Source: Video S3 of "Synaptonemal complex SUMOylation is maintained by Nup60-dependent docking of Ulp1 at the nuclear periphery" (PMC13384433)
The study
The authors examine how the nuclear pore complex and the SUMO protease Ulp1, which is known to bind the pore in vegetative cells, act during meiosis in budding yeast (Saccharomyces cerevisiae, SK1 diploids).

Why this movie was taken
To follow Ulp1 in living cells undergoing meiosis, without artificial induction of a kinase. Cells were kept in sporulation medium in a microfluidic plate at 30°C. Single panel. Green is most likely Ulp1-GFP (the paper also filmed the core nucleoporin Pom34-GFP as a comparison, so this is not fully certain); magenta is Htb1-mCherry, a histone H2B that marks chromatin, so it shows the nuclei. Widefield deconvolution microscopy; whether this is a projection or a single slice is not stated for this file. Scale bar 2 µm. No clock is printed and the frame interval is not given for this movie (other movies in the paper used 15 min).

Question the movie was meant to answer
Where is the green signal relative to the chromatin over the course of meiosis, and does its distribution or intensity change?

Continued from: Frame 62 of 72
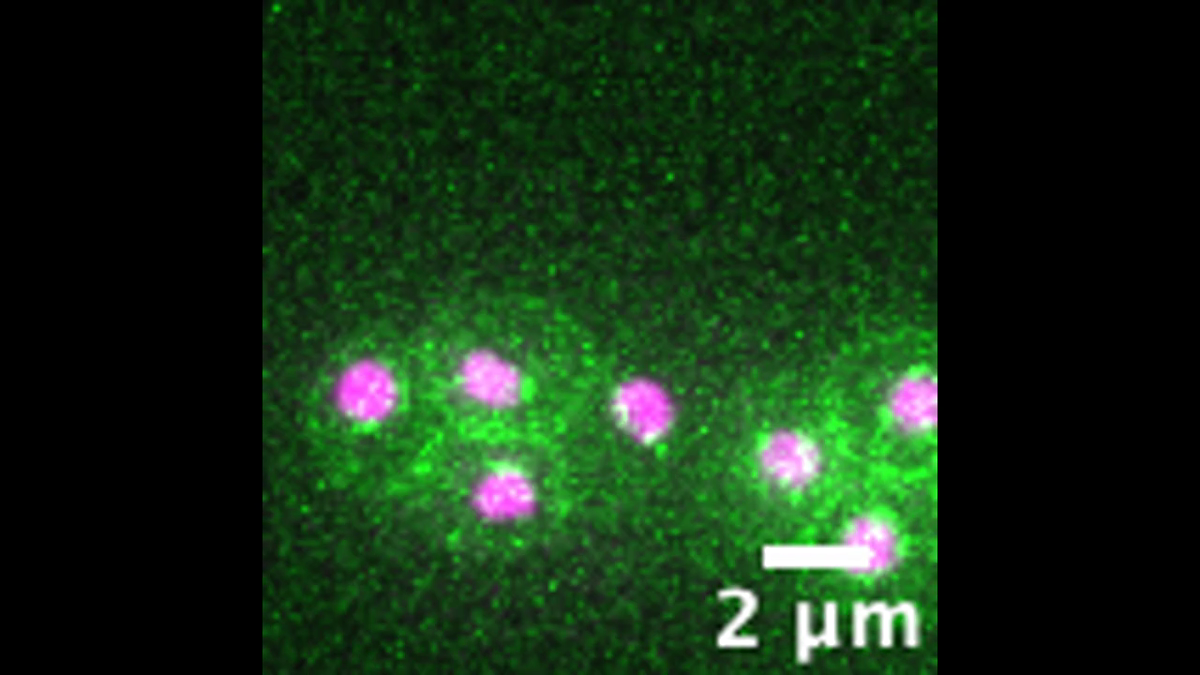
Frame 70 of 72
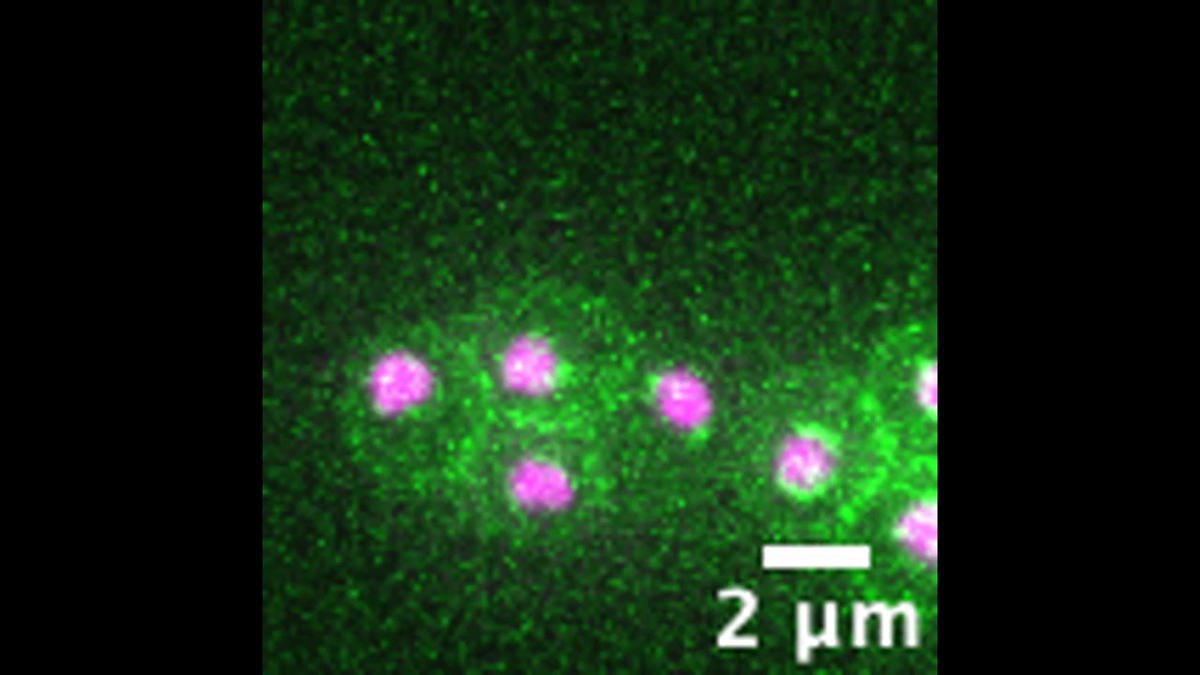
The ascus has reached a steady late state: nothing in this interval reverses or extends the change that began at frame 53. The Ulp1-channel signal fluctuates without a clear trend and remains strongest in the seams between spores. The spore outlines persist at nearly constant positions relative to the nuclei, with the dim interior around the lower nucleus clearest near frame 69, so the spores have stopped rearranging while the brighter material stays around and between them. The four Htb1 masses stay compact, and the central and lower nuclei remain about 2.3 µm apart, so most of their movement is drift of the field.

Ulp1 still marks these nuclei only with brief spots or caps. The outermost nucleus keeps weak patches throughout, while the lower nucleus and the one nearest the neighbouring cell almost lose theirs around frame 65 and partly regain them by frame 69, as incomplete sampling of sparse pore-bound protein would produce. In the neighbouring cell, Ulp1 brightens around more than half of the closest nucleus at frame 70, the strongest contrast there since its haze appeared. That nucleus also moves slightly away from its siblings, by about 0.3 to 0.4 µm, probably a small spore shift.

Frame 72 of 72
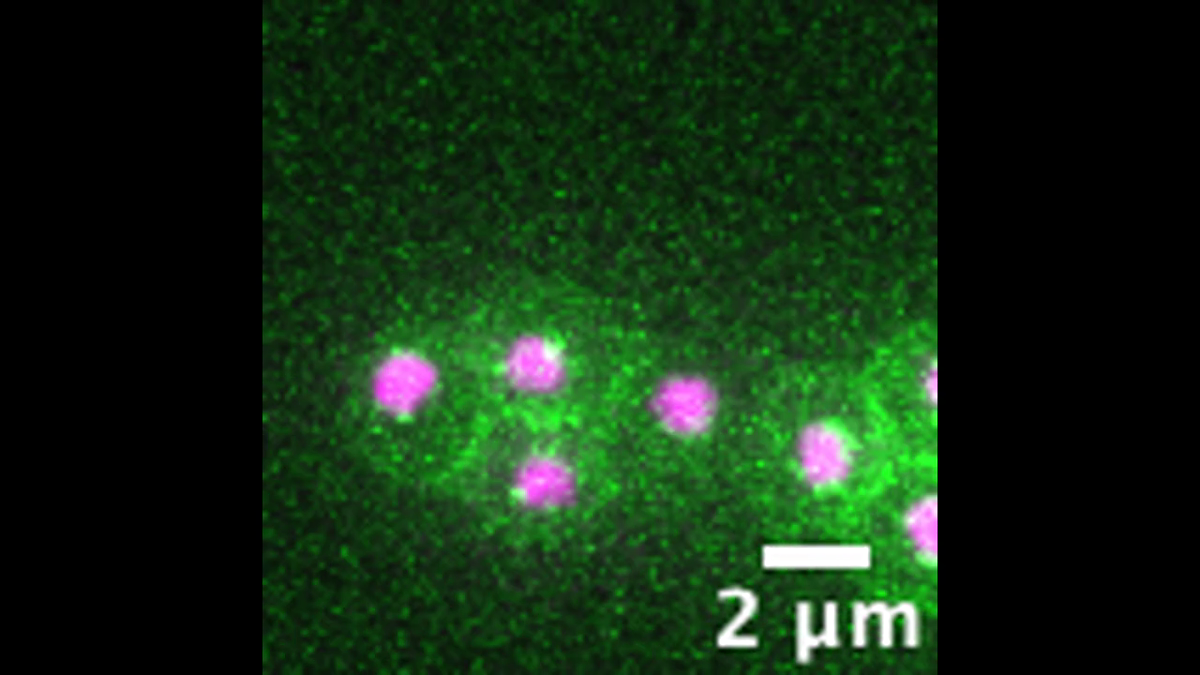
The ascus ends the movie in the same late state: four gamete nuclei stay compact, the central and lower ones about 2.3 µm apart, and the Ulp1-channel signal persists around and between the spores without a clear rise or fall. Ulp1 spots at the nuclei still come and go. The outermost nucleus keeps weak patches, while the central and lower nuclei show small bright caps by the last frame.

In the neighbouring cell, the bright partial rim of frame 70 loses contrast over two frames and becomes an arc facing the sibling nuclei. This fits uneven pore clusters on a turning nucleus, or changing focus, so it is weak evidence of full recovery. The nucleus also moves back toward its siblings.

Overall, Ulp1 (if that is the tagged protein) leaves the chromatin edge during anaphase II, returns to the gamete nuclei as partial arcs within a few frames, and never rebuilds a lasting complete rim in this cell. The late signal lies mainly at and between the spores, and its source remains unresolved.

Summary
In vegetative yeast, Ulp1 sits at nuclear pores, where it can mature SUMO and remove it from selected proteins. Here (assuming the tag is Ulp1-GFP), it begins as an uneven rim around one undivided nucleus (frame 1). Anaphase I stretches that nucleus into two Htb1 masses that Ulp1 still outlines. In anaphase II, Ulp1 gathers mid-cell between the separating chromatin (frame 9), then is spread through the cell one frame later, with almost none at the chromatin (frame 10). Four gamete nuclei round up, and their pairs separate between frames 12 and 13. Ulp1 returns to their edges by about frame 14 and stays there to the end as partial, shifting arcs on nuclei about 1.2 µm across. Signal in the Ulp1 channel jumps between frames 52 and 53 and then plateaus, outlining rounded spores and the seams between them. This would fit vacuolar lysis around protected spores, but the vacuole is not labelled. The frame interval is not given; at 15 min, the movie would last about 18 h.

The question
The movie answers it partly. The signal changes from a rim about twice as bright as the rest of the cell (frame 1 and anaphase I) to no clear rim (frames 10 to 12), then to partial arcs about 1.5 to 1.7 times the rest by frames 14 to 20. So its distribution clearly changes. Total signal falls only about a fifth by frame 10, no faster than the background outside the cell, and barely changes as the rim vanishes; redistribution therefore explains most of the change. The late increase (frame 53 onward) is mainly away from chromatin and is not evidence of pore rebinding. Without a pore marker, the movie cannot fully separate Ulp1 leaving pores from pores being left behind. In other work core nucleoporins, Pom34 among them, stay in an excluded mass for hours (PMC6711709), so dispersal within a frame favours release, and Ulp1 over Pom34 as the tagged protein.

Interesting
1. The late rise takes one frame in each cell, 47 to 48 in the neighbour and 52 to 53 here, as the lower nucleus jumps inward. It could mark vacuolar lysis. Timing is well supported; the cause is a guess. A tetrad carrying a differently localised green protein in another of the study's movies brightens in the same pattern, so the rise is probably not specific to Ulp1. Untagged cells would test autofluorescence; a vacuolar membrane marker would test lysis.

2. Ulp1 returns to the nuclei as the paired nuclei separate (frames 12 to 14). Spindle disassembly may release the nuclei as pores regain Ulp1. I am confident of both events, but not of the link. Tagged tubulin, a basket nucleoporin and shorter intervals would test the order.

3. A gamete nucleus in the neighbouring cell carries broader Ulp1 arcs, covering most of its edge between about frames 37 and 47, so recovery may vary between cells. Confidence is moderate before its haze appears and low afterwards; focus could contribute. Full z-stacks of many tetrads, normalised to a core nucleoporin, would test this.

